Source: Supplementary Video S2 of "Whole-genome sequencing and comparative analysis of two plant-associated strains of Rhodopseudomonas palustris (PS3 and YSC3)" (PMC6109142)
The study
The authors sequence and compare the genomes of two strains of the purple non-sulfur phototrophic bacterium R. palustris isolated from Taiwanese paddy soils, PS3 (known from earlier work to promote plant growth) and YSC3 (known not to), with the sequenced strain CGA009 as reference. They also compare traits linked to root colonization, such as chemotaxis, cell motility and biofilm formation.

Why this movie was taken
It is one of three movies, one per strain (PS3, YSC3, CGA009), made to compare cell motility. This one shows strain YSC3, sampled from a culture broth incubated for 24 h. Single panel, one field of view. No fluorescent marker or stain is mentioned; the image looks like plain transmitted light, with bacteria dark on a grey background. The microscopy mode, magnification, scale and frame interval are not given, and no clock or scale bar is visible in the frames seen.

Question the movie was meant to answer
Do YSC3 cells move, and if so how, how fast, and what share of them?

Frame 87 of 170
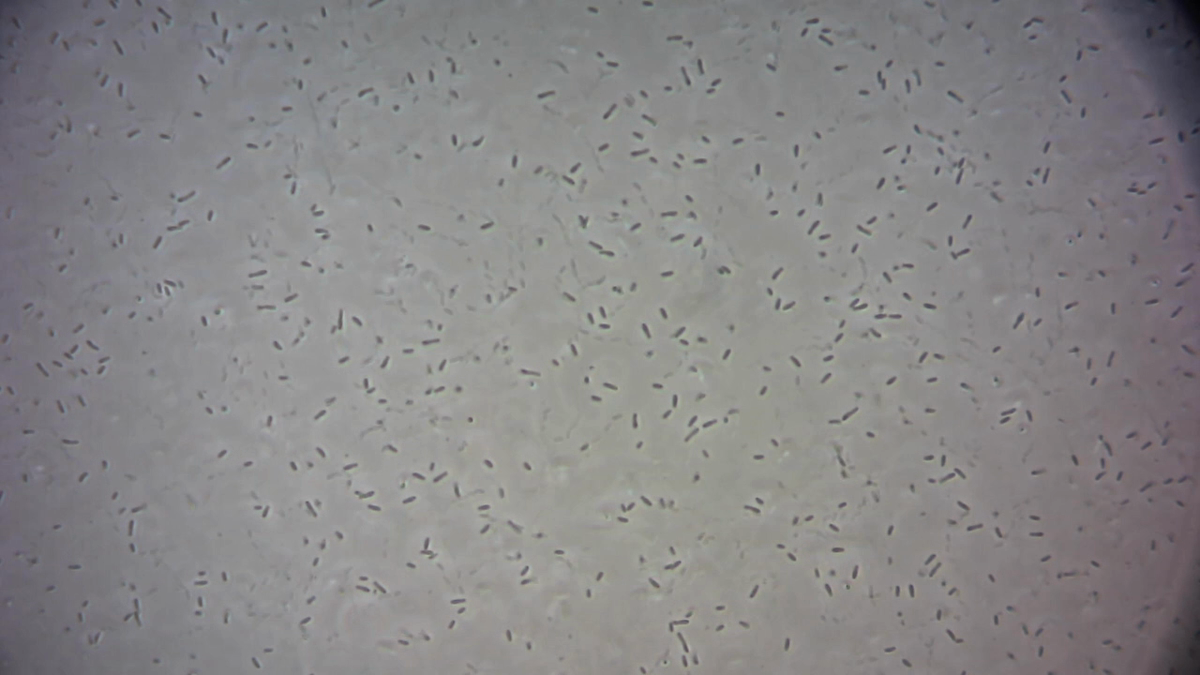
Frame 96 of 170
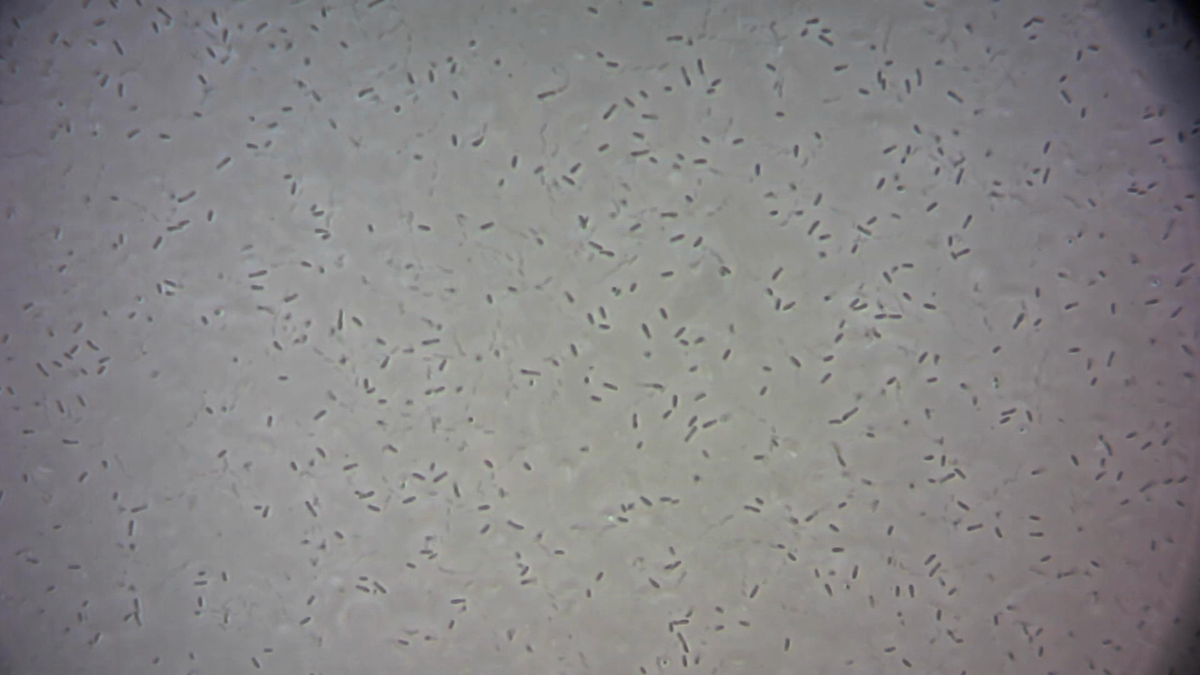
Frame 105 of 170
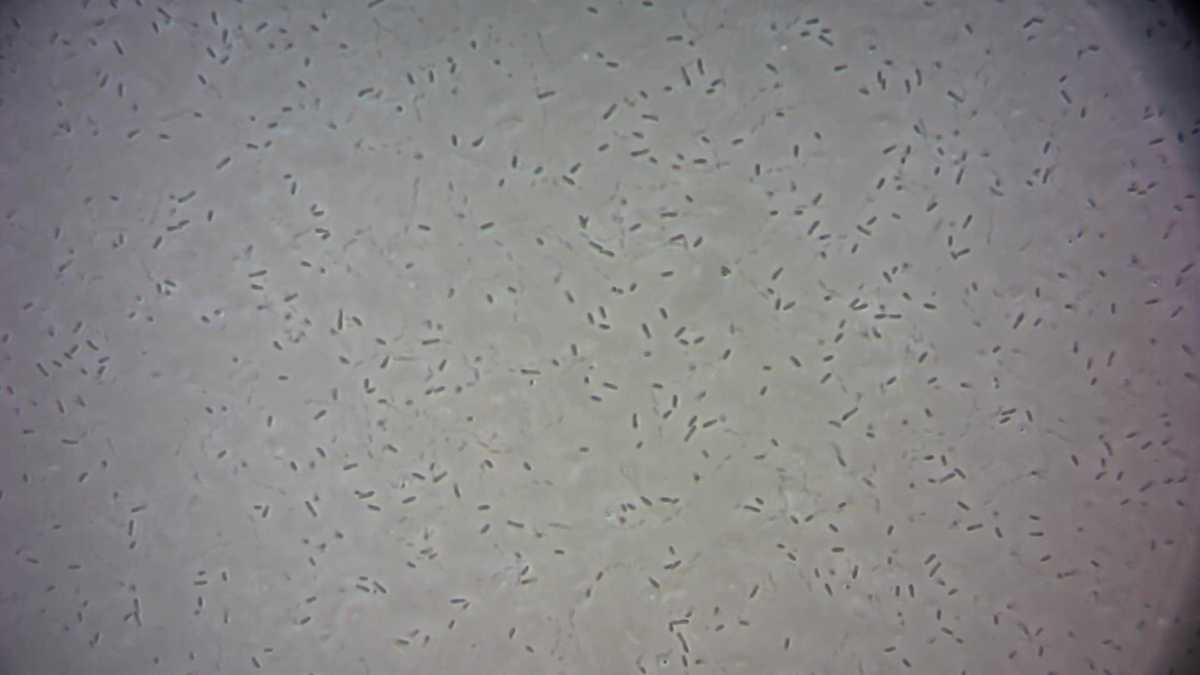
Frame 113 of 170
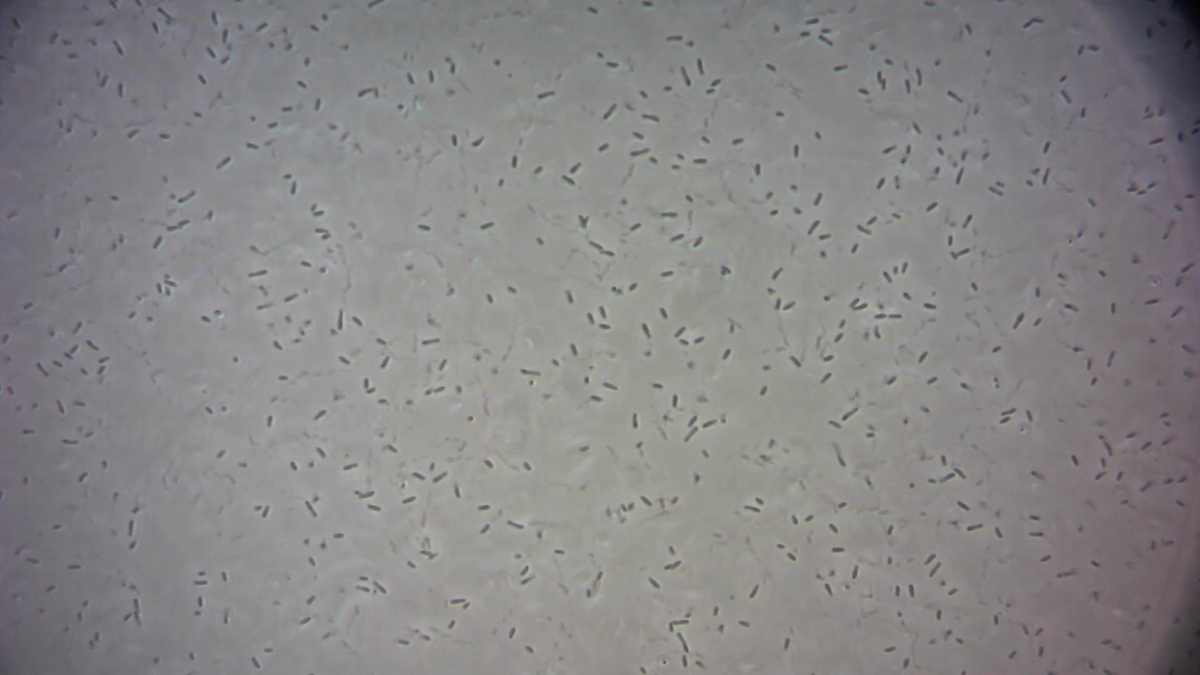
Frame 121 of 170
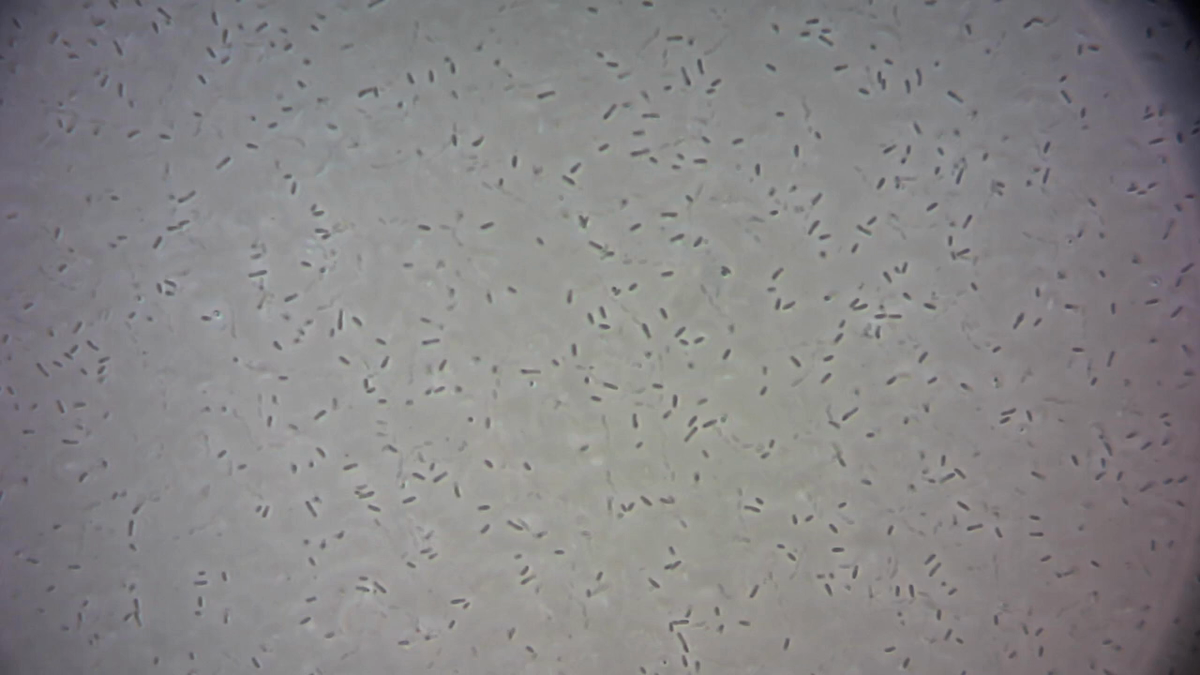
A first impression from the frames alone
Complete arrive, stay and leave visits suggest a short-lived attachment class beside a nearly permanent one. Seen: the short rod lost near frame 100 is not evident at its spot in the sampled frames from about 61 to 78. It is sharp by frame 83 and gone by 102. A rod beside the small round dot is first clear at about frame 121, holds still through about 155, and is gone by 160. Another rod lands by about frame 97 and is still present at about 155. From the notes: about three quarters of the initially settled rods still have a rod at the same spot at the end. Inference: if all settled cells left at one constant rate, that retention would mean a mean stay of roughly 590 frames, so still visits of about 20 to 40 frames should be uncommon. Residence may therefore have two classes, reversible and firm. Established elsewhere: many bacteria show reversible followed by irreversible attachment. The notes recorded the frame-100 loss but not the preceding arrival or the other visits. The visits were chosen by eye, and changes of depth could mimic them.

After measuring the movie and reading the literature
Some bacteria visit the glass; most stay
About four in five of the bacteria lying on the glass at the start are still there at the end of the film, while many newcomers swim in, park briefly with a slight wobble and swim off again.

No focal stack, stain, mutant or clock exists for this movie, so what holds the cells, whether the firm ones are alive, and how long a visit lasts in seconds cannot be tested. The question here is whether some rods stop briefly while others stay.

They do. The clearest case is the rod beside the small dot: a swimmer comes down from above, parks at frame 118, wobbles at 154-158 and leaves by 160. The short rod has a likely match, visible from about 83 and gone by 98. I did not match the frame-97 landing; a similar rod lands at 83-87 and stays.

I then followed every site where a rod held still, using the 79 non-duplicate images. Of 538 rods present at the start, 437 sites were still occupied at the end and 44 departures were validated. Of 147 validated newcomers, 91 left. That is a 41-fold difference in leaving rate. It shrinks to 18-fold if every ambiguous ending of an initial rod is called a departure, and to 7.6-fold if newcomers with ambiguous starts are pooled as well; under a strict setting the last figure is 4.7-fold. PS3 gives 55 of 121 newcomers leaving against 24 of 433 initial rods, with 6.6- and 3.4-fold as the harshest figures. The almost immobile CGA009 shows no validated event among 1445 spots before the field moves, though it does not test overlap by swimmers.

Visitors look loosely held. In YSC3, 42 of 45 wobble more than the median of matched permanent rods, though only 16 exceed the 90th percentile. Side trails are above the same-site median before 22 of 25 strict arrivals and after 20 of 25 departures, which speaks against pure depth change.

Two separate classes are not established. A single Weibull curve fits newcomers' stays as well as two exponentials. Newcomers' leaving rate falls with age at the inclusive setting (p=7e-5) and in PS3 (p=0.02), but not detectably in YSC3 at stricter settings (p=0.28, 0.69). The early loss of initial rods also weakens at stricter settings. Hardening over time, a mixed population, or a dead core all remain open.

The source paper uses the videos to rank speed and its figures show bulk biofilm and gene expression. Mostly brief landings with few lasting ones are known in P. aeruginosa. I found no single-cell stay measurement for R. palustris. This is an ordinary behaviour, counted in a new species.

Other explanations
1. One constant leaving rate for all rods (under 3%). Against: about 6 newcomer departures expected, 94 seen before de-duplication; 4.7-7.6-fold gap even in the harshest pooling. 

2. One broad or hardening distribution, not two classes (about 45%). For: Weibull ties; newcomer hazard falls with age at the 5-uf setting (46, 18, 13, 12, 2 over exposures 480, 445, 400, 352, 106; p=7e-5) and in PS3 at 8 uf (p=0.02). Against: in YSC3 at 8 uf it is not distinguishable from flat (p=0.28, 0.69). Slide age is unknown. 

3. Depth change or hovering without contact (about 10% for most visits). For: no focal stack; out-of-focus swimmers are common. Against: side trails at 22 of 25 arrivals and 20 of 25 departures, constant focus. Five of 25 departures lack an above-median trail. 

4. Tracking or compression artefact (about 5% for the whole effect). For: ghosts persist after departure, many endings are ambiguous (57 initial, 180 arrivals before de-duplication), validation favours uncrowded sites and inflates the ratio, and the fitted 2.5-uf component is probably partly temporal blending. Against: no validated event in CGA009; gap persists at the 8-uf high-contrast setting. 

5. Firm set is dead cells or debris (about 40%, compatible with the best explanation). Untested.

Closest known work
Nearest opened: PMC7042694, P. aeruginosa reversible attachment. Same: most landing cells eventually detach, few stay. Differs: species, flow cell, lineages over hours. 

PMC6759568 (opened), P. aeruginosa near glass: 0.2% of attached wild-type cells detach per second, about 2.3% in stator mutants; attachment orientation linked to leaving. Differs: no newcomer-vs-settled comparison in passages read. 

PMC6029103 (opened): fast- and slow-attaching phenotypes; attachment rates, with detachment neglected. 

PMC5491521 (opened): adhesion begins reversible and hardens within minutes by multiple tethers; supports the one-hardening-process rival. 

PMC4472842 (opened by keyword search): R. palustris biofilms in flow cells; no single-cell residence data returned. 

PMC6855561, PMC6581867: listing only. 

Left as new: only the single-cell stay counts for R. palustris YSC3 and PS3, not found in my searches.

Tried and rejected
Plain nearest-neighbour linking (298 complete stays) was inflated by track breaks and replaced by validated site occupancy. Some spots were double-counted; de-duplication changed YSC3 from 551 to 538 initial rods and from 150 to 147 newcomers. My first-draft lower bound of 8-fold was too strong: pooling ambiguous arrivals lowers it to 3.4-7.6-fold, so I narrowed it. My first-draft wording that newcomers show no hint of hardening was also too strong. The unmatched trail test showed a modest excess (100% and 96% vs 71%); the same-site test replaced it. Two exponentials are not unique. At threshold 28 PS3 has 1 arrival and is uninformative. CGA009 after frame 48 was unusable because the field moves.

